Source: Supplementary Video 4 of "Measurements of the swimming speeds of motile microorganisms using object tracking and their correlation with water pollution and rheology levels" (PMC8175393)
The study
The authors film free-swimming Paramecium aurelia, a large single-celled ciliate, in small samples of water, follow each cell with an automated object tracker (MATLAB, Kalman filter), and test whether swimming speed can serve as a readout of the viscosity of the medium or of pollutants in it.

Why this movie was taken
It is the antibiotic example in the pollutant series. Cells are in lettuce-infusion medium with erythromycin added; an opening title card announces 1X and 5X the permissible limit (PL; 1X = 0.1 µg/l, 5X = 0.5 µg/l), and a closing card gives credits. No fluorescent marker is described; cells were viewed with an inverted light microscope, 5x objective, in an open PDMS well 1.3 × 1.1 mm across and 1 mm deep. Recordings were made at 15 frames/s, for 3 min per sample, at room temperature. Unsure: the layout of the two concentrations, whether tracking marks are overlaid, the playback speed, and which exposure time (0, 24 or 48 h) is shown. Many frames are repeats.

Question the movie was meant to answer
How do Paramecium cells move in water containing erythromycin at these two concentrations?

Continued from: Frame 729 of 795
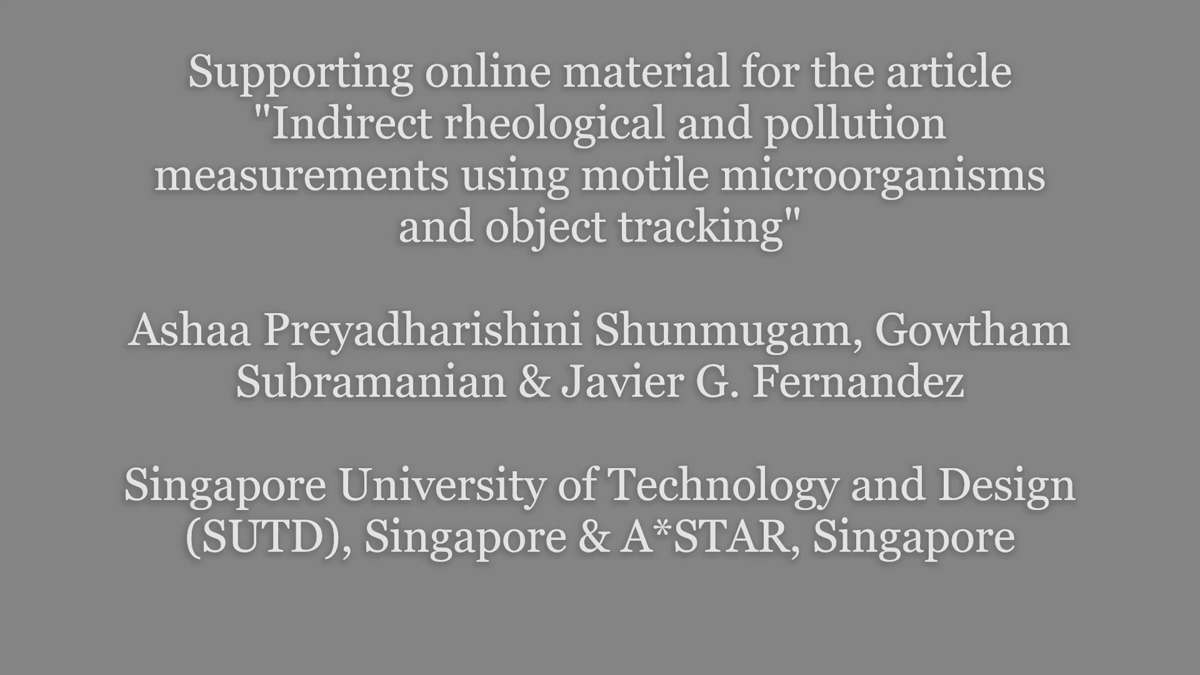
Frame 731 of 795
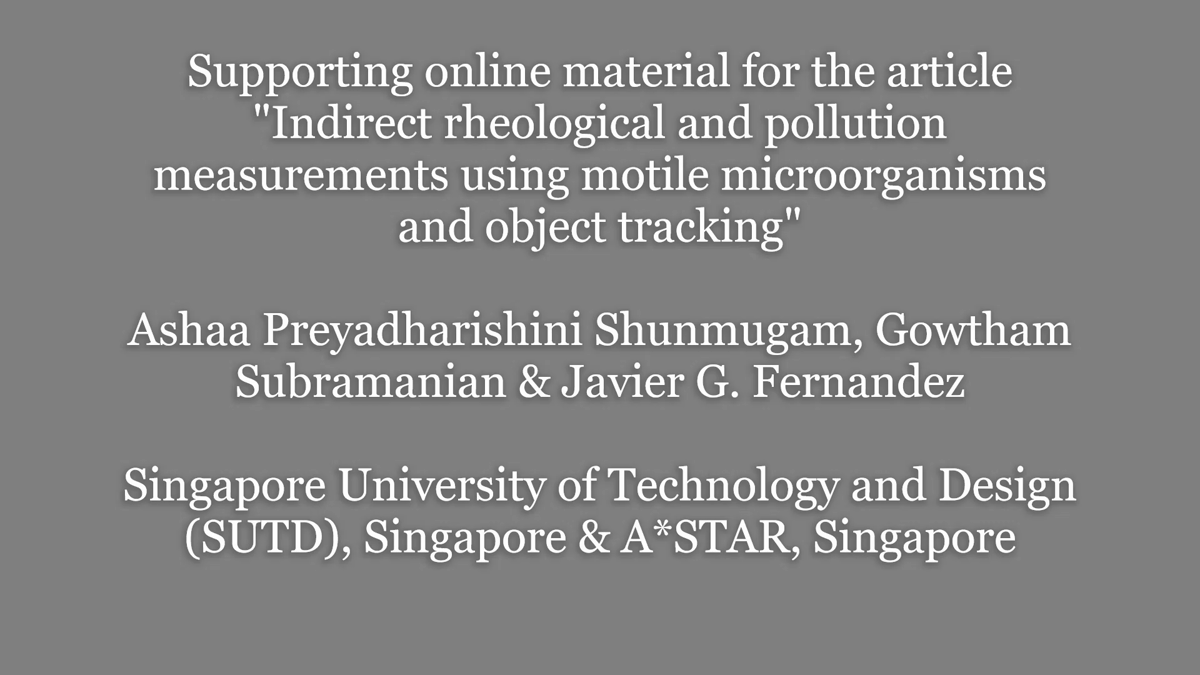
The Paramecium cells are still out of view and only the credits have brightened, so this interval shows nothing about ciliary beating, steering or erythromycin and is not time at rest.

The mitochondrial explanation, still a guess, could be tested with the resistant strains mentioned at the start. If erythromycin slowed cells by blocking mitochondrial ribosomes, P. aurelia carrying resistance mutations in mitochondrial DNA should keep their speed at a dose that slows sensitive cells. If both strains slowed alike, a cause outside those ribosomes, such as changed ions, food or handling, would be more likely. Neither recording makes that comparison.

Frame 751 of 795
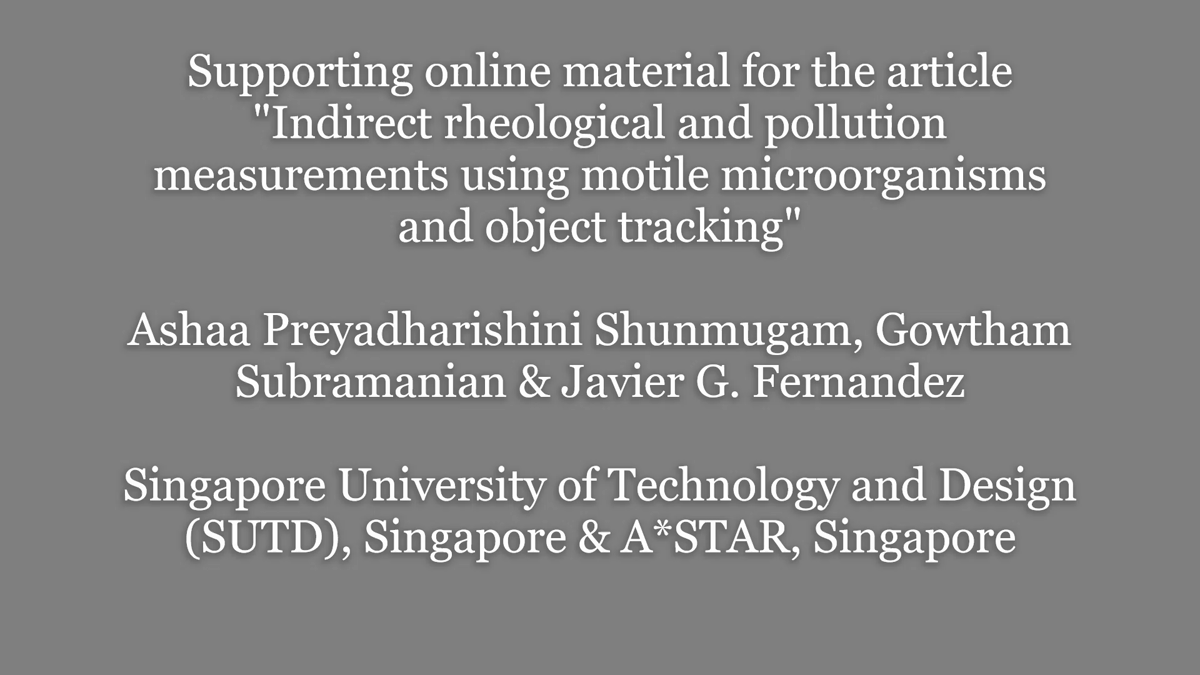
The Paramecium cells remain out of view and the closing credits are unchanged, so this interval shows nothing about ciliary beating, steering or a response to erythromycin, and it should not be counted as time at rest. What the movie supports is still limited to its two recordings: one Paramecium-like swimmer at each dose kept moving forward and steering, and the slower one, at 5X, stayed near surfaces. Whether erythromycin contributed to that difference remains unresolved.

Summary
Paramecium swims by ATP-driven ciliary beating, with membrane voltage setting beat rate and direction. Since coasting is negligible at this scale, speed follows thrust and drag almost at once.

In the 1X recording (by frame 91 to about 399), one Paramecium-like cell crossed open water at roughly 90 to 120 µm per 16 frames. It met a wall, backed up by about 15 µm and turned end-on, with net progress falling to about 20 µm per 16 frames (by frame 187). It touched the wall again, swung away without further backing and regained its pace by frame 279, apart from a short slowdown beside a filament. It crossed about 570 µm nearly straight by frame 373, then reached a second wall and turned against it by frame 399.

In the second recording (401 to about 703; confirmed as 5X by 511), another swimmer crept along a wall, sped up to about 40 to 60 µm per 20 frames by 631, and steered away by 703, still slower than the 1X cell. No backing was visible at 5X, though a brief calcium-driven reversal could have been missed. Cards fill the start and the end of the movie.

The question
The movie answers this partly. Both followed swimmers moved forward and steered in erythromycin, so neither dose abolished ciliary propulsion in these cells, and the 1X cell could still back up and turn at a wall. The 1X cell made fast, nearly straight runs interrupted at walls (frames 91 to 399); the 5X cell moved more slowly, following a wall and then curving away (401 to 703).

The movie does not show that erythromycin caused the difference. It follows one main swimmer per dose, has no drug-free control, and the 5X cell stayed near surfaces. In the study's viscosity movie, swimmers in 0.01% methylcellulose covered about 45 to 60 µm per 16 frames; if that movie plays at a similar rate, the 5X cell's faster stretches are close to that range. A smaller body in the same 5X medium covered about 75 µm per 16 frames, so not everything there swam slowly. Exposure time and playback speed are unknown, so true speeds cannot be given. The title and credit frames show no cells.

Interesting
The 1X swimmer backed up briefly at its first wall contact, yet swung away from the next contact without visible backing (frames 157 to 215). The first looks like a short avoiding reaction and the second like the passive sliding that P. tetraurelia shows at about 90% of obstacle contacts (PMC10206458). I am fairly sure of the backing, less sure that calcium caused it. High-speed imaging of cilia, with calcium-channel mutants such as *pawn*, which cannot reverse, would test this.

The 5X swimmer followed a wall, and flocs loosened or shifted along its path (511 to 703). Thigmotaxis could be slowing it, while its ciliary currents or contact disperse bacterial clumps. I am fairly sure that the flocs changed as it passed, less sure of the cause. Tracer beads and three-dimensional tracking, with and without flocs and drug, could separate these effects.

The main swimmers were only about 55 to 60 µm long, and smaller bodies, about 20 to 30 µm, moved too. Swimmers in the study's other movies, including those its tracker labels as Paramecium, measure about 55 to 75 µm against their wells, so the main swimmers are probably the study's usual cells, from a small strain or with my scale too low. The smaller bodies are probably other protists from the infusion. I am fairly sure that sizes were mixed, but unsure of identities. Calibrated higher magnification and 18S rRNA sequencing would settle this, and tracks could be filtered by size.

